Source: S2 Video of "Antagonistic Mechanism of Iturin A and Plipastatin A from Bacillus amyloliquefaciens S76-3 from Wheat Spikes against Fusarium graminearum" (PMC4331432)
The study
The authors purify cyclic lipopeptides, iturin A and plipastatin A, from Bacillus amyloliquefaciens strain S76-3, isolated from wheat spikes, and examine conidia and hyphae of the wheat pathogen F. graminearum (strain 5035) exposed to each compound by light, fluorescence and electron microscopy.

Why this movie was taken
It is one of three time-lapse movies of living hyphae: no compound (S1), iturin A (S2, this one) and plipastatin A (S3). Hyphae were grown from conidia for 6 h, then kept with iturin A (50 µg/ml) in half-strength YPG medium for 6 h before filming, so the first frame is not an untreated state. Single panel, transmitted light (apparently Nomarski/DIC), no fluorescent marker. Filmed at room temperature for 200 min; the paper says 5 frames per second, but the file has only about 492 distinct frames, so the real frame interval is uncertain. No clock or scale bar is visible in the frames.

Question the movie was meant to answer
How do the shape, growth and branching of hyphae behave over time in the presence of iturin A?

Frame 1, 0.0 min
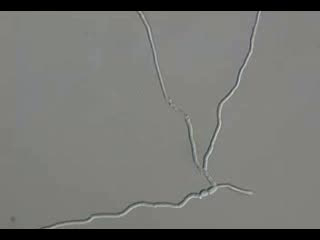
This is a young colony of *Fusarium graminearum*: the short string of swollen cells is probably the germinated conidium, and long hyphae run out from it. Each hypha is a walled tube divided by septa and normally extends only at its tip, where secretory vesicles deliver membrane and wall-building enzymes while turgor pushes the new wall outward. Septal pores let cytoplasm flow between compartments, and in related fungi Woronin bodies plug them when a neighbour is wounded (PMC5656841). Iturin A and its relatives are known from other work to form pores in fungal membranes (PMC6693446), so the film tests whether tips can still extend and branch while membranes are under attack.

After 6 h with the compound, the hyphae are mostly smooth, full-looking tubes without obvious branches. One stretch of the left upper hypha and the stalk joining both upper hyphae to the conidium look pale and broken. It is tempting to call these emptied compartments, but both slope along the direction in which DIC gives a tube least contrast. In the paper's untreated movie, hyphae on the same slope look equally pale and broken although their tips are growing. Paleness here is therefore not evidence of lost cytoplasm. The short hypha beside the conidium has a visible tip, the best place to test for growth; most other tips lie out of view.

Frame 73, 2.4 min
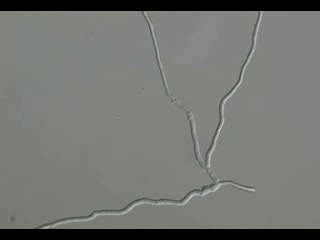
The colony holds its form over this interval, with no clear growth, new branch or fresh burst. The short hypha's tip stays about the same distance from the conidium, once the shared drift of the whole colony is allowed for. A couple of minutes is too short to call growth arrested, since a slow tip might advance only a micrometre or so.

The pale stretch of the left upper hypha is now easier to read: a continuous, narrow tube bridges the gap, and the stalk too keeps two distinct side walls. The broken look at the start was partly poor image definition. The chitin-glucan wall is therefore unbroken along both segments, as expected if iturin A acts on membranes rather than dissolving the wall, but equally expected of an undamaged hypha. The tube's narrow look need not mean lost turgor, because hyphae on this slope show faint side walls without any treatment. Fuller compartments abut the pale stretch at knob-like junctions, possibly septa. Brief thickening of all hyphae together is focus, not swelling.

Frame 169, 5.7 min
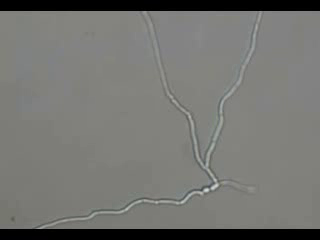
The colony shows no clear growth, branching or bursting over these three minutes. The fork, bends and septal junctions keep their positions, and the short hypha still ends at about the same distance from the conidium, although its tip is now too blurred to detect a small advance.

The pale compartment and the stalk now look almost as solid as their neighbours, but this is not cytoplasm flowing back into emptied cells. Both segments brighten gradually and together while the short hypha fades and every outline softens. A focus drift explains all of this, with the short hypha probably lying at a different depth, so its fading is not evidence of lysis either.

The episode shows that the apparent width and fullness of a compartment depend on focal plane here, on top of its orientation, so neither can report turgor or contents. The continuous outline still supports an intact wall.

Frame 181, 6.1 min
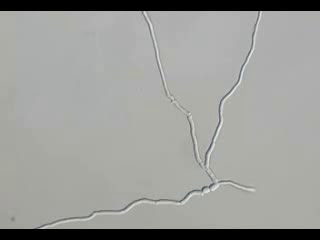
The colony shows no growth, branching or bursting. The short hypha is crisp again and still full right up to its tip, which ends at about the same distance from the conidium, so its fading was defocus rather than lysis. The pale compartment and the stalk regain their earlier look within half a minute, just as the illumination is raised and focus is reset, which is too fast and too exact a reversal for cytoplasm filling and draining.

Hyphae here are shaded dark on one flank and bright on the opposite one, and both pale segments run nearly along that shading direction, where DIC gives a tube's walls least contrast. The pale base of the left branch, beside the fork, lies the same way. Orientation therefore explains the paleness without any loss of contents; emptying is not excluded, but nothing here requires it. The wall remains continuous, and the knob-like ends of the pale stretch may be septa or small outgrowths.

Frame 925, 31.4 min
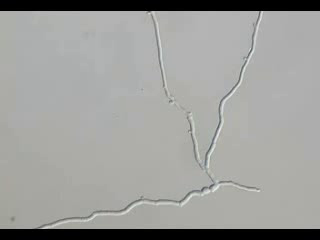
The short hypha is alive and slowly extending. Its tip moves roughly one hyphal width farther from the conidium, mostly gradually, although the conidium stays in place. Continued tip growth implies working vesicle delivery and enough turgor in that compartment, despite iturin A. The pace is modest: in the paper's untreated movie, two tips gain about two to two and a half hyphal widths over a similar stretch.

Several other hyphae acquire small side knobs, the first by about 12-14 minutes and others by about 19 minutes, and they remain in place: along the right upper hypha, below the pale compartment and on the long lower hypha. They could be branch initials, where polarity machinery sets up new growth sites, or cytoplasm bulging or leaking through weakened wall. Only elongation into tubes would favour branching, and they are still stubby.

The left upper hypha also swings about 5° toward its neighbour beyond the pale compartment, turning near the kink there. That compartment's varying thickness still tracks focus.

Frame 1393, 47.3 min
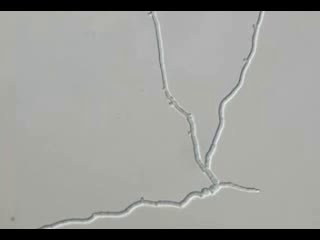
The colony has almost come to a standstill: no hypha visibly lengthens, branches or bursts over these 16 minutes. The short hypha's tip keeps the same distance from the conidium, whereas at its earlier average pace it should have gained over half a hyphal width. Its growth has therefore stalled, perhaps because a leaky membrane drains the turgor and ion gradients that drive tip extension, although nothing here measures either.

The side knobs on the upper hyphae and the long lower hypha persist without elongating into tubes. A branch initial that had established polarity would normally push outward within this time; in the untreated movie a new side shoot lengthens visibly over a similar interval. Arrested initials or small plugs of extruded cytoplasm now look likelier than active branches.

The pale compartment and stalk look filled, thin, then filled again as focus shifts, so they are neither emptying nor refilling. Their walls remain continuous.

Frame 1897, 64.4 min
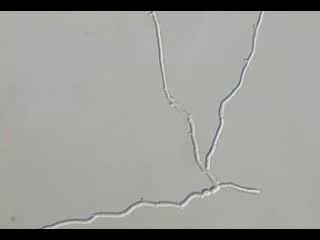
The colony is still at a standstill: no hypha clearly lengthens, branches or bursts over these 17 minutes. The short hypha's tip gains at most a small fraction of its width, within the wobble of the outlines. With about half an hour now passed without clear advance, stalled tip growth looks more likely than chance, possibly because leaky membranes cannot hold the turgor and ion gradients that extension needs. The side knobs also stay stubby, so none has become a working branch.

The pale compartment thins early and then stays thin and faint, even when focus shifts thicken the stalk. This does not show loss of contents: the two segments differ slightly in slope and probably in depth, and untreated hyphae on this slope look just as thin and beaded while their tips grow. Whether the compartment is alive cannot be read from its contrast. Hyphae on both sides remain full, so no damage is seen spreading along the hypha.

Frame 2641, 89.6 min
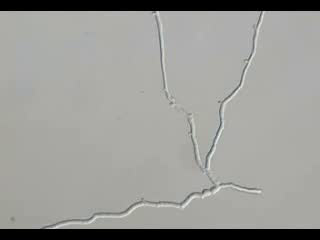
The colony remains stalled: no hypha clearly lengthens, forms a branch tube or bursts over these 25 minutes. The short hypha's tip gains only a small fraction of its width once the colony's shared drift is allowed for, so the lack of clear extension now spans nearly an hour. It still looks full, so arrest need not mean lysis; a partly leaky membrane could keep cytoplasm in place yet fail to sustain tip growth.

A small knob appears on the outer side of the bend in the right upper hypha by about 75 minutes and stays, still less than half a hyphal width long. It may be a branch initial or a little extruded material; an attached particle is also possible, since specks drift in the medium too.

The pale compartment thickens and thins together with the stalk as focus changes, so its faint, broken final look does not show emptying. The left upper hypha shifts slightly more toward its neighbour, still turning near the kink beyond the pale stretch.

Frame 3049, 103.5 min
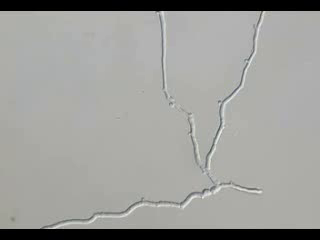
The colony makes two more small side knobs, while its visible tip stays nearly still and no hypha forms a branch tube or bursts. The short hypha's tip gains at most a sliver, within outline wobble, yet it stays full. A tiny knob appears at its bend by about 100 minutes and persists to the end of the interval, and another appears low on the right upper hypha, on the side facing away from its neighbour. The earlier knob at the right hypha's bend now stands out a little farther, still shorter than one hyphal width. New sites therefore keep starting, but none yet behaves like a growing branch.

The clearest change is mechanical: the left upper hypha swings steadily toward its neighbour by about 4°, staying nearly straight while its lower kink barely moves. This places the hinge at that kink, just beyond the paired knobs. The driving force is unknown: medium flow or growth beyond view could push it, and nothing shows that the hinge region has lost turgor. The pale compartment's two walls still bridge the gap.

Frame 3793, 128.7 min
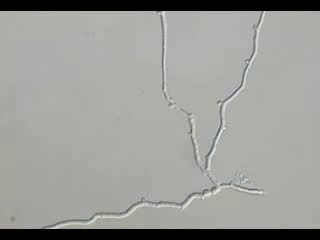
An outside object drifts in and lodges against the short hypha; the hypha neither bursts nor branches there. At about 110 minutes a faint, out-of-focus smudge lies in the open medium beyond the tip. Some 20 seconds later it is beside the tip, and after another 20 seconds it rests above the knob at the bend. It rearranges abruptly at about 115 minutes, then stays as a granular haze. Material arriving from outside within a minute cannot be cytoplasm leaving the hypha, and no fungal branch grows so fast; drifting debris fits. The knob was there about ten minutes earlier, so it is a separate outgrowth of the hypha.

The short hypha keeps its outline and contrast, and its tip gains no more than a small fraction of its width, so its membrane and turgor show no sudden failure.

The right upper hypha does change slowly: the knob at its bend lengthens to about one hyphal width, and the newer knob below it becomes a distinct bead. At least one site can therefore still push outward, slowly. The left upper hypha finishes most of its swing.

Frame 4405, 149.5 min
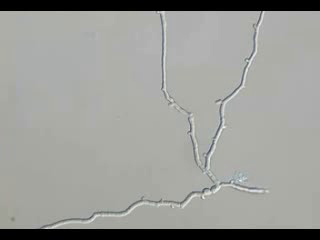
The colony is extending again in several places, so the standstill described earlier no longer holds everywhere. The short hypha's end moves roughly one hyphal width farther from the conidium, mostly before about 139 min, then slows. The added piece is paler and narrower than the shaft, so it could be tip growth leaving the focal plane or contents oozing through a softened tip.

A knob appears at the base of the right upper hypha by about 139 min and stays, while the one at that hypha's bend lengthens into a short peg, somewhat longer than one hyphal width. More stubs stand out along the long lower hypha from about 142 min, and the conidium carries a short, hooked peg, though sharper late focus probably exaggerates some. Many short sites would fit abortive or very slow branching or local bulging of weakened wall; neither is proven.

The object lodged beside the short hypha stays put, and the hypha next to it still looks full.

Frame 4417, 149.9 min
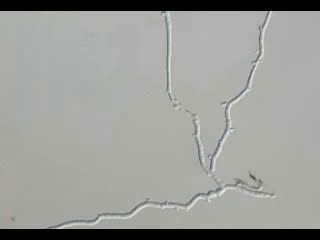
The colony did not remodel itself this fast. In a single frame step every part of the colony jumps sideways together by about one hyphal width, many outlines change, and the haze beside the short hypha is replaced by a dark, curved strand with a hooked, ragged end. The new view then holds. A nudge of the specimen with a refocus, or a gap in the recording, explains this better than a cell response within seconds.

The strand is best read as the drifted object lodged there earlier, now closer to focus and perhaps shifted. It runs beside the shaft near the knob and curls away, which could suggest a thin, malformed branch, but it arrived from the medium, so it says nothing about how the hypha grows.

The short hypha's tip is no farther from the conidium, and its paler, more granular shaft is probably focus. Extra stubs on the right hypha and the broken look of the pale compartment need the same caution.

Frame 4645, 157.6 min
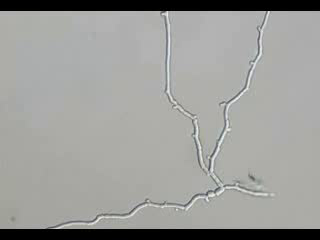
The colony stays arrested: no hypha lengthens, forms a branch tube or bursts in these eight minutes. The short hypha's tip keeps its distance from the conidium, and the pegs and stubs on the right upper hypha persist without clear elongation, as expected of abortive initials, fixed bulges or very slow shoots.

The dark strand beside the short hypha softens back into a hazy cloud just as the hyphae turn thin and crisp, so cloud and strand are one object lying at another depth from the colony. That fits debris caught above or below the hypha, and its changes of shape are not growth or leakage.

The pale compartment and stalk go from broken to double-walled, back to broken and finally solid, too reversibly for emptying and refilling. Their walls still stand, but their contents cannot be judged here.

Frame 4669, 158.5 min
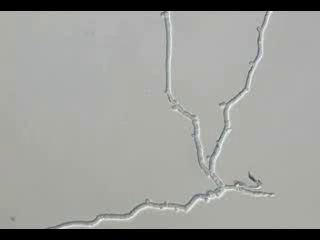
The colony does not visibly change in this minute: nothing lengthens, branches or bursts, as expected for hyphae whose extension has to be measured over tens of minutes.

As focus shifts, the haze beside the short hypha's shaft resolves into a narrow strand with a dark, hooked end, running from near the bend alongside the shaft. It looks like a thin branch rising out of plane, but this is the object that drifted in from the medium and lodged there, so its apparent link to the hypha is contact or overlap rather than growth. The hypha's own outgrowth is the small rounded knob at the bend, which was present before the object came and now shows beside it. That knob has not become a tube, so this site resembles the other stubs on the colony.

The pale compartment goes from solid to thread-like to double-walled with coarse granules, again following focus.

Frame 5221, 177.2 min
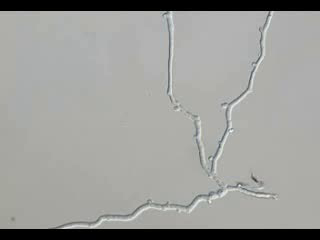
The colony remains arrested: no hypha clearly lengthens or bursts in these 19 minutes. The short hypha's tip moves only with the colony's shared drift, although its very end looks notched by 177 min. The strand lodged beside it stays fixed too, moving only as the colony moves, as attached debris would.

Several knobs on the right upper hypha now look like small, bright, rounded beads, but none becomes a tube. Because they sharpen and soften together with focus, real swelling in this interval is uncertain. A persistent round stub fits a bulge where weakened wall yields in all directions, or a droplet of extruded material, better than a polarised branch.

The stalk and pale compartment again alternate between walled tubes and broken threads with coarse granules. Hyphae on the same slope look beaded in the untreated movie as well, so the granules are not good evidence of clumped, dying cytoplasm.

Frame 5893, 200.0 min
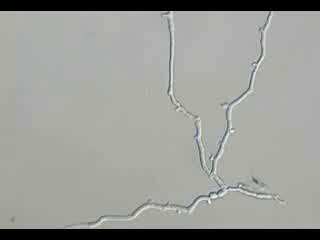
The short hypha extends again at its end, so the arrest in the last note was a pause rather than permanent. From about 178 min its end advances gradually to roughly one and a half hyphal widths farther from the conidium, which stays put. The addition is narrower and paler than the shaft, slightly kinked, and begins at a notch in the old tip. It could be regrowth by a tip that still holds turgor, or contents oozing through a weakened apical wall. Its thin look does not decide between them, because the new piece turns onto the slope where even untreated hyphae look thin and faint; its steady advance fits tip growth somewhat better.

Nothing else clearly grows. The knobs and pegs stay short, and the debris strand keeps its place. It and the far part of the lower hypha fade late, probably through focus. The stalk ends as two clear walls around a pale interior, which its orientation alone can explain.

Overall, under iturin A this colony does not collapse. Its visible tip grows in bouts with a long pause, and its side sites mostly remain stubs. In the untreated movie, side shoots lengthen as straight tubes throughout, so failed branch elongation is the clearest difference, though each condition is shown by only one colony.

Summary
Fusarium* hyphae normally lengthen only at the tip, where secretory vesicles supply wall and membrane and turgor drives expansion. Other work shows that iturin-type lipopeptides form pores in fungal membranes (PMC6693446). At 0 min, after 6 h of exposure, the stalk and one stretch of the left upper hypha looked pale, but both slope along the direction of weakest DIC contrast. Untreated hyphae on that slope look the same while growing, so lost contents are not shown; their walls stood until 200 min. The short hypha's end advanced about one hyphal width by 31 min, barely moved until about 125 min, gained about one more by 150 min, paused, then gained about one and a half, as a thin, kinked piece, from 178 min. In total it gained roughly four to five hyphal widths. Stubby knobs appeared by 12–19 min, at the right hypha's bend by 75 min, at the short hypha's bend by 100 min, and at more sites by 150 min; the right bend knob became a peg about one and a half widths long. At about 110 min an object drifted in and lodged beside the short hypha, later resolving into a hooked strand; it is neither a burst nor a branch. No bursting was seen.

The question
The movie answers this partly. With iturin A present, the main tubes keep their general shape while their outlines become knobbly. The one visible tip extends intermittently, with a pause of about an hour and a half (31.4, 103.5, 149.5 and 200.0 min). Side sites multiply but mostly remain knobs (31.4, 103.5, 149.9 and 200.0 min). The untreated movie, if its frame interval is the same, shows tips gaining about three and a half widths in 50 min and at least six in 160 min, and side shoots becoming straight tubes two to four widths or more long. Impaired branch elongation is thus the best-supported difference; slower tip growth is likely but rests on one tip. Most other tips lie out of view, magnification and interval are uncertain, and pre-treatment is missing.

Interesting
1. Many sites start an outgrowth, but most stop within about one hyphal width. Polarity may be initiated but not maintained, or weakened wall may bulge. The right bend peg keeps lengthening slowly, at a pace near the slowest untreated shoot, so arrest is not universal. I am confident that stubs appear and persist, not of their cause. Lifeact, a labelled polarisome protein and FM4-64 would show organised tips in branches; wall staining would separate bulges from extruded droplets.

2. Membrane damage cannot be read from this film. The pale segments match untreated hyphae of the same orientation, so neither emptying nor containment by plugged septa is established. Rotating the specimen under DIC would test orientation, and propidium iodide with cytoplasmic GFP would test viability and leakage.

3. The left upper hypha pivots about 15° at a kink beyond the pale stretch, mostly at 0–34 min and 85–128 min. Flow or growth beyond view may push it, and the kink may be a weak point. The movement is certain, its cause is not. Wider-field imaging without flow, plus osmotic shifts or local stiffness measurements, could separate these.

